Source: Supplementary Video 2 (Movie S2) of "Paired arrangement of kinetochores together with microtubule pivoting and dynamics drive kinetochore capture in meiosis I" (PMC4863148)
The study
The authors combine live imaging of fission yeast (Schizosaccharomyces pombe) zygotes at the onset of meiosis I with a computer model, to study how microtubules, which grow from the spindle pole bodies, come into contact with kinetochores, the protein complexes that link chromosomes to the spindle.

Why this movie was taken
It belongs to the part of the study that describes the microtubules. It shows one live meiotic zygote with no drug or mutant treatment mentioned. Green is GFP-labelled tubulin (microtubules); magenta is the kinetochore protein Ndc80 labelled with tdTomato; overlap looks white. The spindle pole bodies have no marker of their own. Single panel; spinning-disc images, shown in the paper as maximum-intensity projections of z-stacks, with 168 nm pixels. Frames are 3.5 s apart; the printed clock runs from -17.5 s to 434.0 s, with zero set by the authors. Scale bar 1 µm. The strain names given for this movie do not match the Methods, so the exact strain is unsure.

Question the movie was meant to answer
How do the number, length and position of the microtubules behave over time at the onset of meiosis I, and where are the kinetochores meanwhile?

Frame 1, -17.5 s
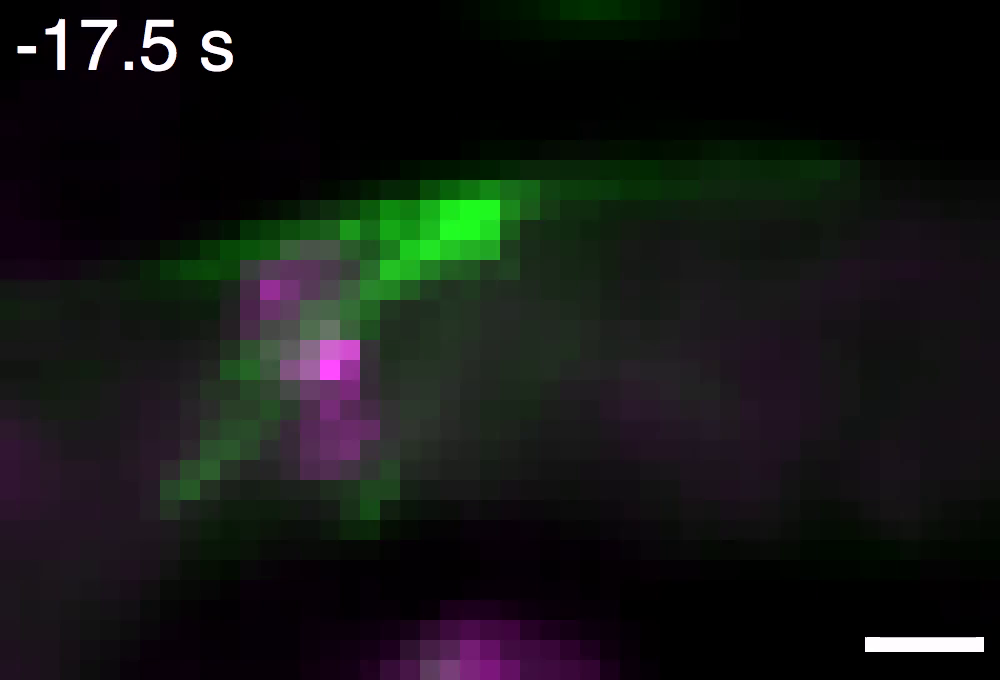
In this zygote, kinetochores must be brought back to the spindle poles before chromosomes can segregate. From other work in fission yeast, telomeres gather at the spindle pole body during meiotic prophase while centromeres let go of it, as cytoplasmic microtubules swing the nucleus back and forth (horsetail movement). At meiosis I onset, the duplicated poles nucleate microtubules inside the still-closed nucleus. These grow, shrink and may pivot around the pole until they meet kinetochores. The experiment asks how many microtubules search, how far they reach, and where Ndc80 sits meanwhile.

The cell now has a pole-centred array and scattered kinetochores. Microtubules converge on one intense tubulin focus, which probably marks the unlabelled spindle pole bodies, not yet visibly separated. Faint microtubules extend roughly 3 µm from it in both directions along the cell, and another runs obliquely past the kinetochores. Such lengths suggest leftover cytoplasmic microtubules from prophase, although the nuclear envelope is unmarked. Ndc80 forms several patches, the brightest about 1.7 µm from the focus, so most kinetochores are away from the poles. Tubulin overlaps some of this signal, but in a projection that does not prove attachment.

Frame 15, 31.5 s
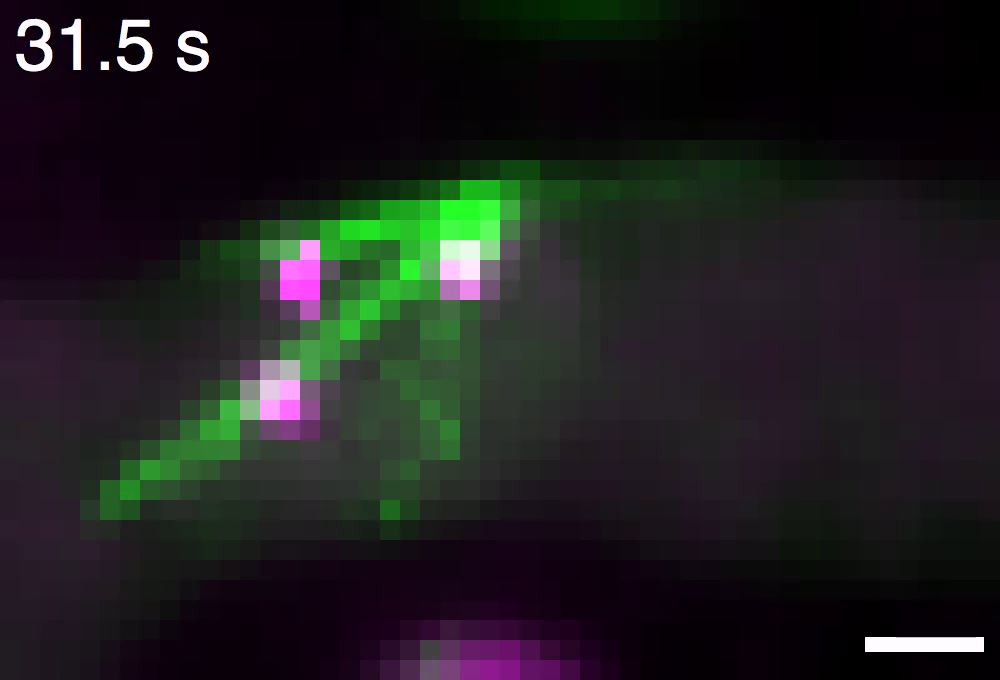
The zygote has brought one kinetochore group back to the pole. Ndc80, loosely strung out at 0 s, resolved into three foci, probably the three bivalents. One set off within the first 3.5 s, came within about 0.4 µm of the tubulin focus at 14 s and then stayed, covering roughly 1.4 µm at about 0.1 µm/s, a directed run that is hard to explain by diffusion. It travelled about 0.3 µm to the side of the oblique bundle, between that bundle and a fainter strand, so the microtubule that carried it cannot be identified. It may have slid along a microtubule's side, but a faint shrinking microtubule could equally have pulled it: in other fission yeast meiocytes, Dis1 makes kinetochore-bound microtubule tips shrink and so draws kinetochores in (PMC9701203).

A second focus shifted onto the oblique bundle by 14 s and has stayed about 2.2 µm out, suggesting lateral contact without retrieval. The third lies beside the upper bundle, about 1.5 µm out. The oblique bundle now reaches almost 4 µm; its association with Ndc80 makes it likelier nuclear than the leftover cytoplasmic array I suggested. The fainter strand pivoted several degrees toward the oblique bundle, and from about 17.5 s another strand grew on its other side, so the array is gaining microtubules as well as pivoting. The poles remain unresolved.

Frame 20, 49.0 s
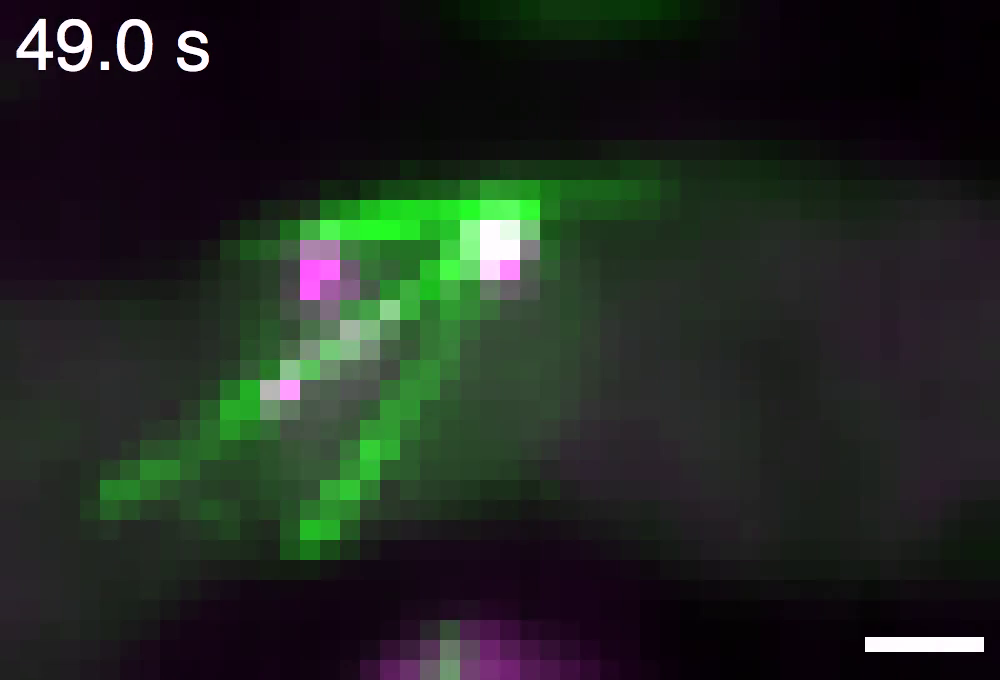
The zygote is now starting to retrieve the second kinetochore group, but only part of it moves. Ndc80 on the oblique bundle stayed fairly compact, about 2 µm or more from the pole, until 42 s. By 45.5 s it had begun to spread along the bundle, and at 49 s its leading signal lies about 1.2 µm from the pole while a small trailing focus remains near the old site. The front gained about 0.3 µm in the last 3.5 s, close to the first run's speed. The bundle still extends beyond both parts, which favours lateral sliding, though a shorter shrinking microtubule could be hidden within it. If this focus is a bivalent, one homologue's kinetochores may be leading while the other's lag.

A second microtubule, probably a bundle formed as two faint strands merged, swung by roughly 10-15° about the pole and now reaches about 3.2 µm. That strengthens the case for pivoting, but it carries no clear Ndc80. The first kinetochore group remains at the pole, and the third remains about 1.6 µm out.

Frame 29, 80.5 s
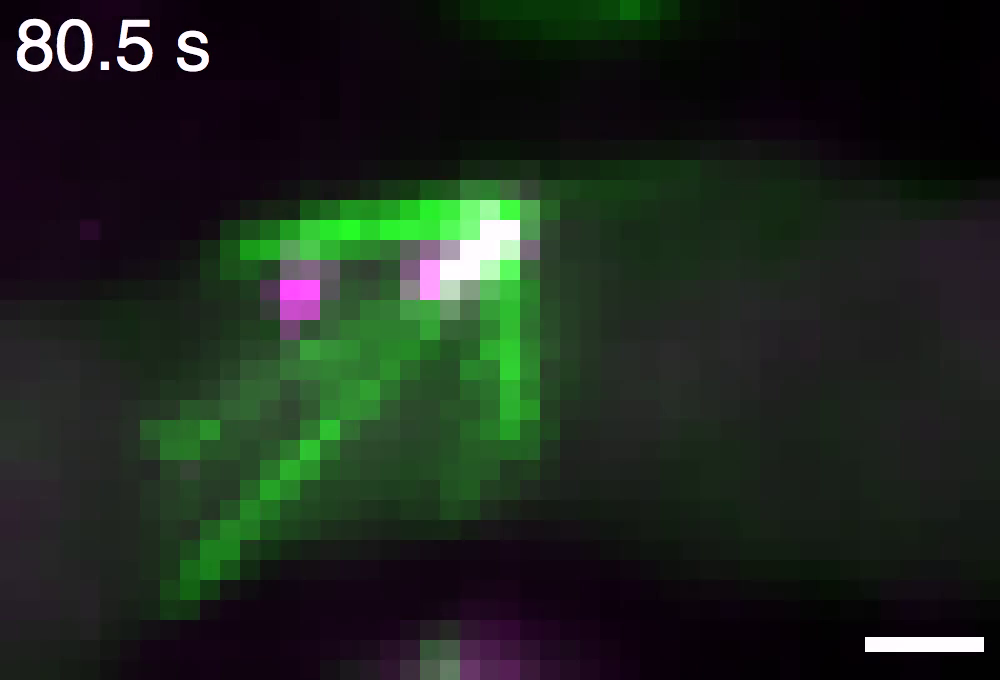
The zygote has now brought most of the second kinetochore group close to the pole, in two steps. Its leading Ndc80 signal apparently merged with the polar cluster by 59.5 s. The trailing one followed at about 0.09 µm/s, moving from roughly 1.9 to 0.6 µm out by 66.5 s, where it stalled. The two arrivals fit homologous kinetochores moving partly independently, though overlapping foci make identities uncertain. The carrying bundle faded but still reached far beyond its cargo, which supports lateral sliding without excluding loss of a hidden, shrinking microtubule.

The search array is also being remodelled. The neighbouring bundle grew from about 3 to 4 µm and swung another 10°, mostly by 66.5 s. A new microtubule emerged on the pole's other side, lengthened to about 1.7 µm and pivoted inward by roughly 35°, without meeting obvious Ndc80. The third group briefly stretched toward the upper bundle, then recompacted about 1.8 µm out, so contact there remains unproductive or absent.

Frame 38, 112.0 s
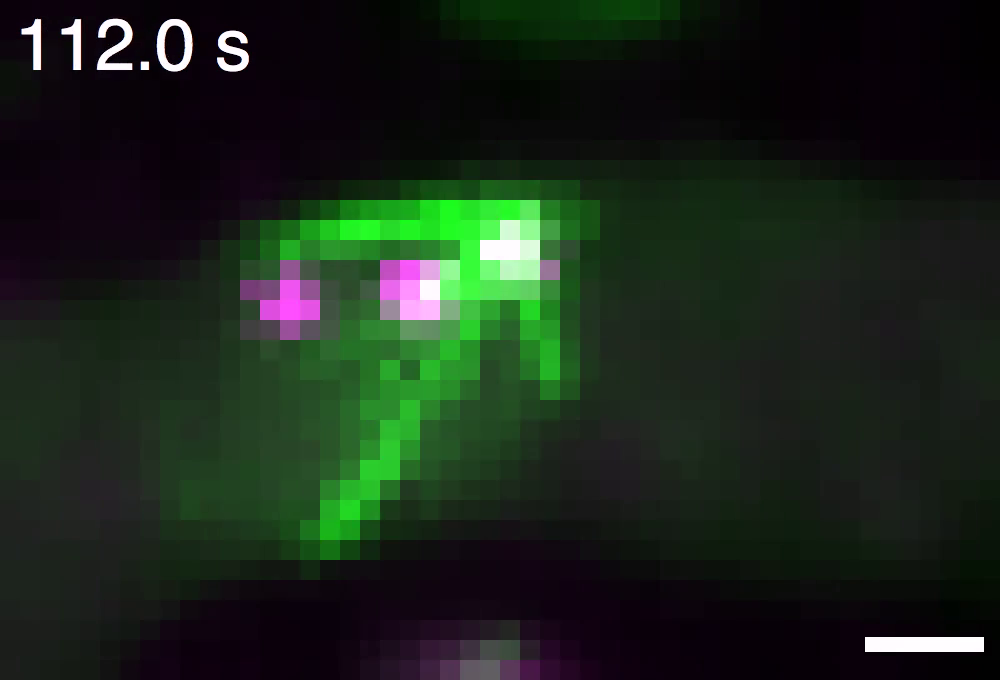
The search array keeps sweeping the nuclear region and is consolidating, but it has not yet retrieved the third kinetochore group. The microtubule that emerged earlier on the pole's far side grew from about 1.8 to 3 µm while swinging steadily by roughly 30° toward the older long bundle, so it has turned by about 65° since it appeared. That bundle faded, shortened and drew inward. By 112 s one brighter bundle remains, so they probably merged, although the older one may have largely depolymerised. A replacement microtubule, about 1.3 µm long, appeared on the vacated side by 108.5 s.

The second group's lagging focus did not hold its ground: it backed off until it stood about 0.9 µm from the polar Ndc80, clearly separated from it. Tubulin still meets its pole-facing side, so a short, regrowing microtubule may hold it end-on, but slippage after a lateral attachment is also possible. The third group again stretched toward the upper bundle, then recompacted about 1.9 µm out. The bundle's tip now lies beside it, without poleward movement.

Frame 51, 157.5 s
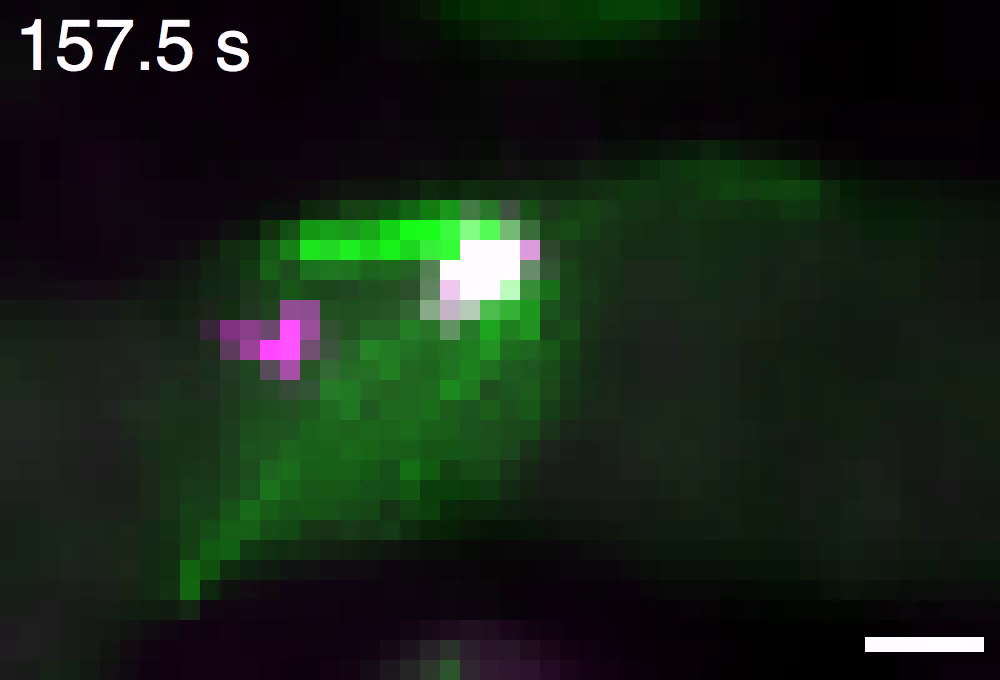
The zygote has now drawn the second group's lagging kinetochores into the polar cluster, while the third group remains uncaptured. The lagging Ndc80 focus stayed about 0.8-0.9 µm from the pole until 143.5 s, joined to it by tubulin, then merged with the polar cluster by 150.5 s, covering roughly 0.5 µm in 7 s. With no long microtubule clearly extending past it, end-on pulling by a shrinking microtubule is plausible, but motor-driven sliding remains possible. Its earlier retreat and the merged signals mean this arrival need not be final.

Meanwhile the long oblique bundle reached about 3.7 µm and swung another 10° toward the third group, but dimmed into a broad haze. It may have splayed into several faint microtubules; free nuclear tubulin could contribute. The replacement microtubule grew to about 2 µm, then faded without meeting obvious Ndc80.

Another microtubule grew away from the kinetochores at roughly 0.06 µm/s, reaching nearly 3 µm. It runs beyond the haze along the cell edge, so it is probably cytoplasmic. The third group shifted off the upper bundle, arguing against stable attachment there.

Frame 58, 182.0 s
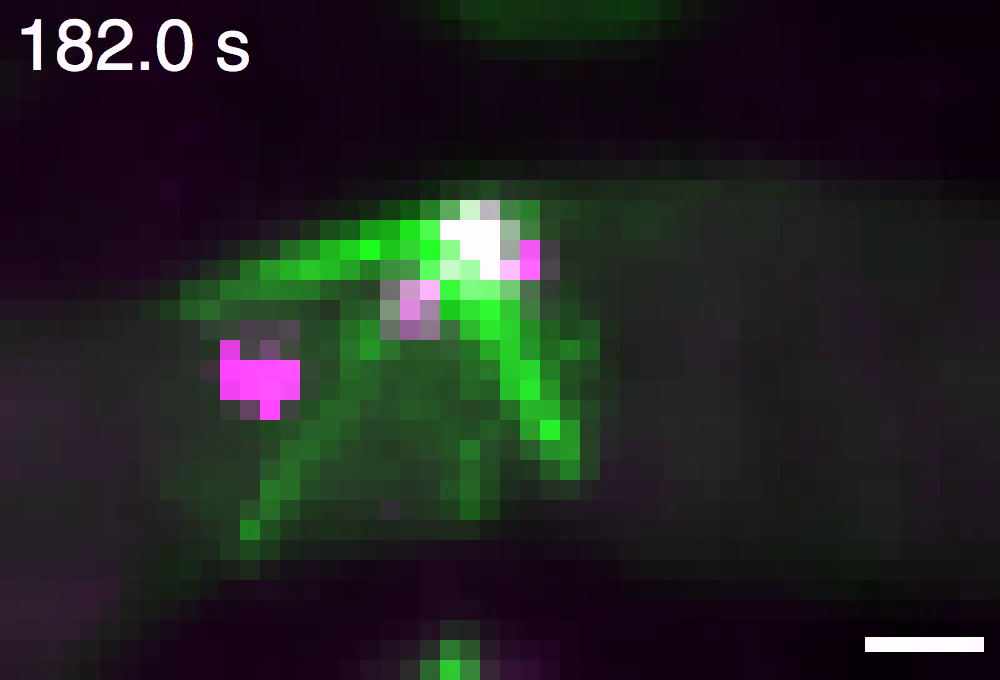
The array is losing some microtubules and growing others, yet the third kinetochore group stays uncaptured. The probable cytoplasmic microtubule faded, consistent with depolymerisation. Below the pole, a new microtubule or bundle grew from roughly 0.6 µm at 161 s to 2.1 µm, toward a region without obvious Ndc80. As the tubulin haze dimmed, separate strands became clearer, supporting a splayed array. The oblique strand shortened from about 3.7 to 3.2 µm and pivoted slightly away from the third group.

The upper bundle extended from about 1.9 to 2.6 µm and tilted toward that group, but its Ndc80 drifted off to about 2.1 µm from the pole. It now lies between two long microtubules without clear overlap with either, so reach alone is not enough for capture.

The polar cluster has loosened on both sides. An Ndc80 focus, probably the second group's lagging part, separated by 171.5 s and stays 0.7-0.8 µm out. The oblique strand appears to continue past it, so lateral tethering is plausible. Another patch has emerged on the pole's far side, about 0.5 µm out, beside the base of the new bundle; that bundle may hold it, or kinetochores may simply be shifting around the pole.

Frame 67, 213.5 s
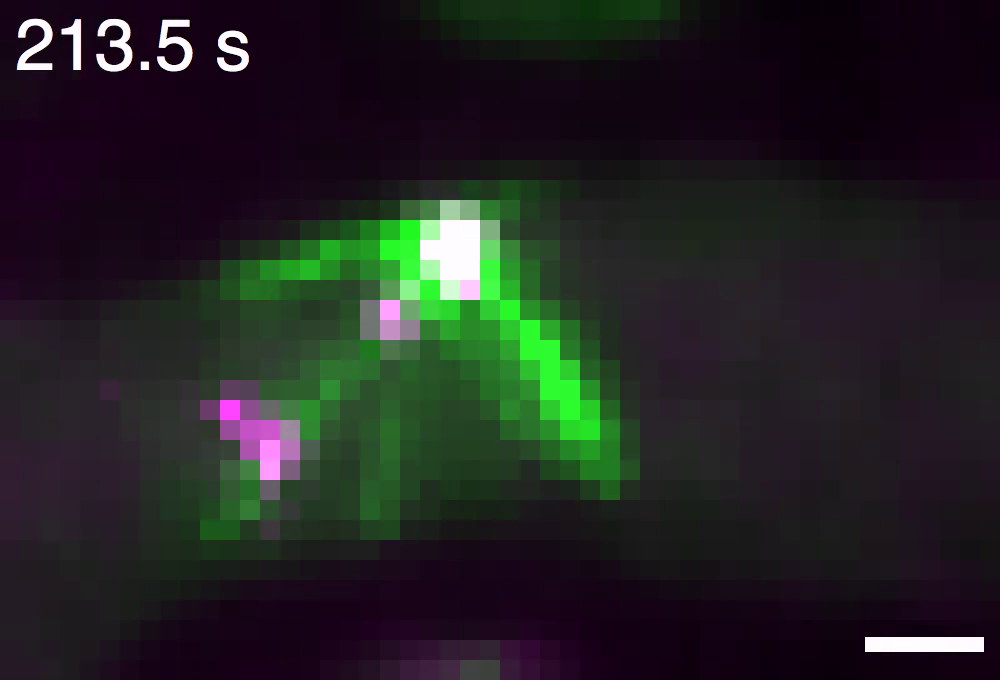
The array now appears to have made its first convincing contact with the third kinetochore group. The oblique microtubule faded and shortened to about 2 µm by 192.5 s. Tubulin then regrew at roughly 0.07 µm/s to about 3 µm, on a path turned several degrees toward the group. As it passed, between 199.5 and 203 s, the compact Ndc80 patch split: one focus overlapped the microtubule while the other stayed off it. This suggests that one homologue's kinetochores were captured first. The microtubule extends about 0.7 µm beyond the contact, which favours side-on attachment, but the focus remains about 2.3 µm out, so transport has not begun.

Elsewhere, a middle strand pivoted about 15° toward the oblique one, while the upper bundle shortened to about 1.9 µm. The bundle on the far side swung outward by roughly 10° and probably zipped up with a fainter neighbour. Ndc80 beside the pole rejoined the polar cluster, while the second group's lagging focus stayed 0.7–0.8 µm out.

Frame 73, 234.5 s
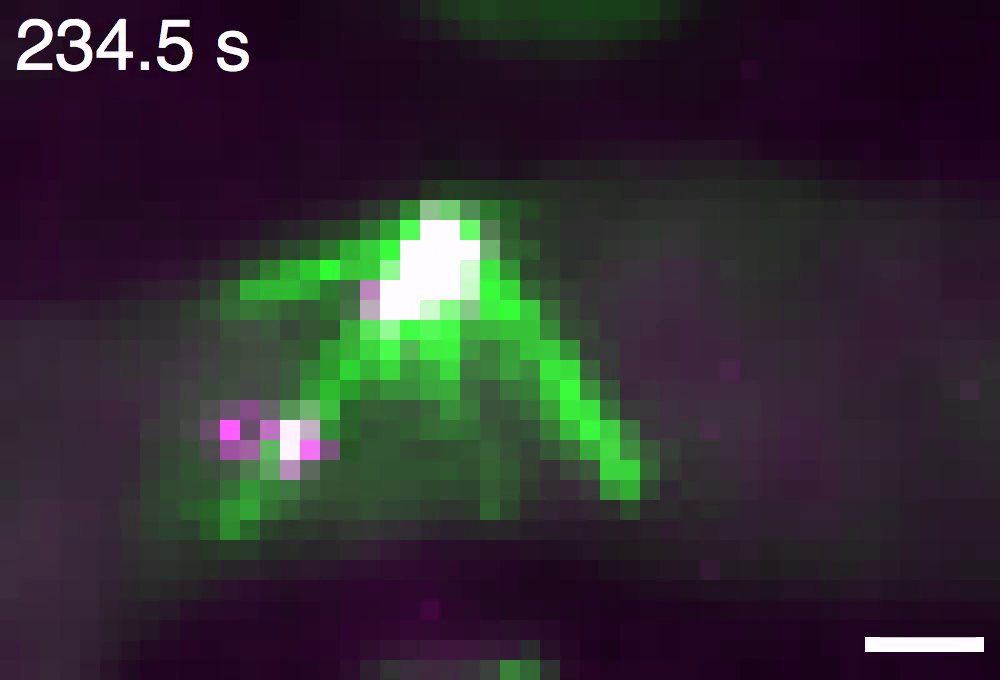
The third kinetochore group's contact is holding, and its attached part has begun to move poleward. After capture its Ndc80 focus first edged outward, to about 2.4 µm from the pole at 224 s, as the captured microtubule kept shifting. It then moved in steadily, to roughly 2.0-2.1 µm by 234.5 s. From 231 s the microtubule brightened by about half relative to the surrounding cytoplasm, probably by bundling or added polymer, and it still extends about 0.9 µm past the focus. This favours lateral sliding over pulling by a shrinking tip, though a small swing of the microtubule contributes some displacement. The second focus stays off the microtubule, about 0.5 µm away, so the presumed homologues remain unequally attached.

The second group's lagging focus drew in from 0.8 to about 0.6 µm by 220.5 s and now blends with the polar signal; its earlier retreats make permanence uncertain.

Searching continues: the middle strand disappeared, short microtubules grew from the pole, and a thin strand appeared beside the far-side bundle, which began to dim. The upper bundle briefly reached about 2.4 µm, then shortened without meeting Ndc80.

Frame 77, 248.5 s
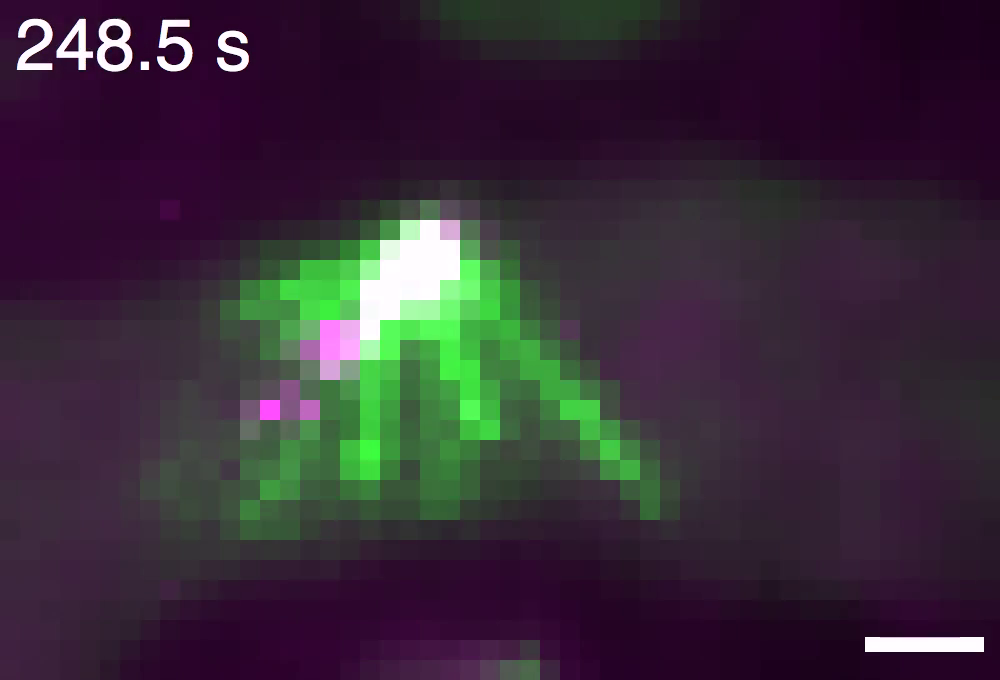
The zygote is now retrieving the third kinetochore group, and both parts are moving. The attached Ndc80 focus travelled from about 2.0 to 1.0 µm from the pole in 14 s, roughly 0.07 µm/s, at a fairly even pace. The other focus hardly approached until 241.5 s, when it lined up behind the leader along the oblique microtubule. It then followed to about 1.8 µm out. It may have attached to the microtubule itself, or been towed through the chromosome by its linked partner.

The microtubule reached about 3 µm at 241.5 s and still extends more than 1 µm past the leading focus, although it has since faded and shortened. That again favours lateral sliding, but tubulin beside the cargo is now weak, so a hidden shrinking microtubule could contribute.

Searching has not stopped: two strands below the pole grew to about 1.7 and 1.5 µm, fanning apart without meeting obvious Ndc80. The far-side bundle dimmed but kept its length, perhaps losing some bundled microtubules.

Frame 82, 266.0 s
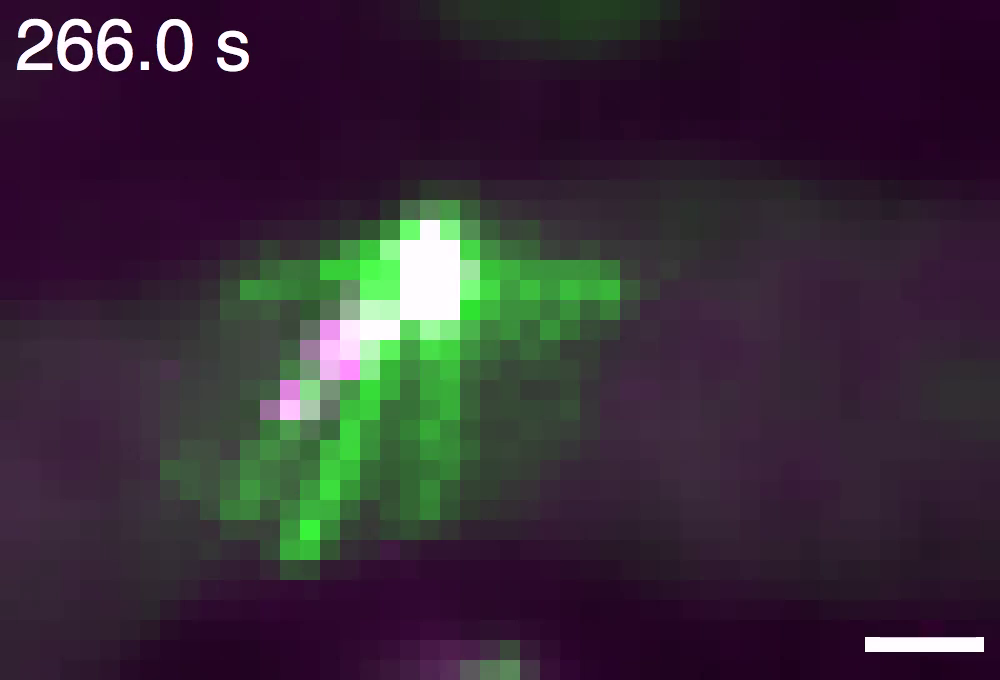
The zygote has paused retrieval of the third kinetochore group. The leading Ndc80 focus came within about 0.75 µm of the pole at 252 s, then settled back to 0.9-1.0 µm. The trailing one hovered between about 1.6 and 1.7 µm. The second group's lagging kinetochores may have re-emerged here, so the leader's identity is uncertain. Tubulin regained strength between the two foci by 255.5 s and extends about 1 µm past the trailing one, so that part is probably now attached itself rather than merely towed. Persistent tubulin beyond both supports side-on holding with intermittent transport.

Meanwhile the array turned over. The far-side bundle shrank from about 2.8 to 1.8 µm between 252 and 262.5 s, roughly 0.1 µm/s, then disappeared, consistent with depolymerisation. A new microtubule grew nearby to about 1.6 µm, pointing away from the kinetochores. Of the two fanned strands, one lengthened to about 2.7 µm while tilting toward the third group; the other swung inward by nearly 20° and dimmed.

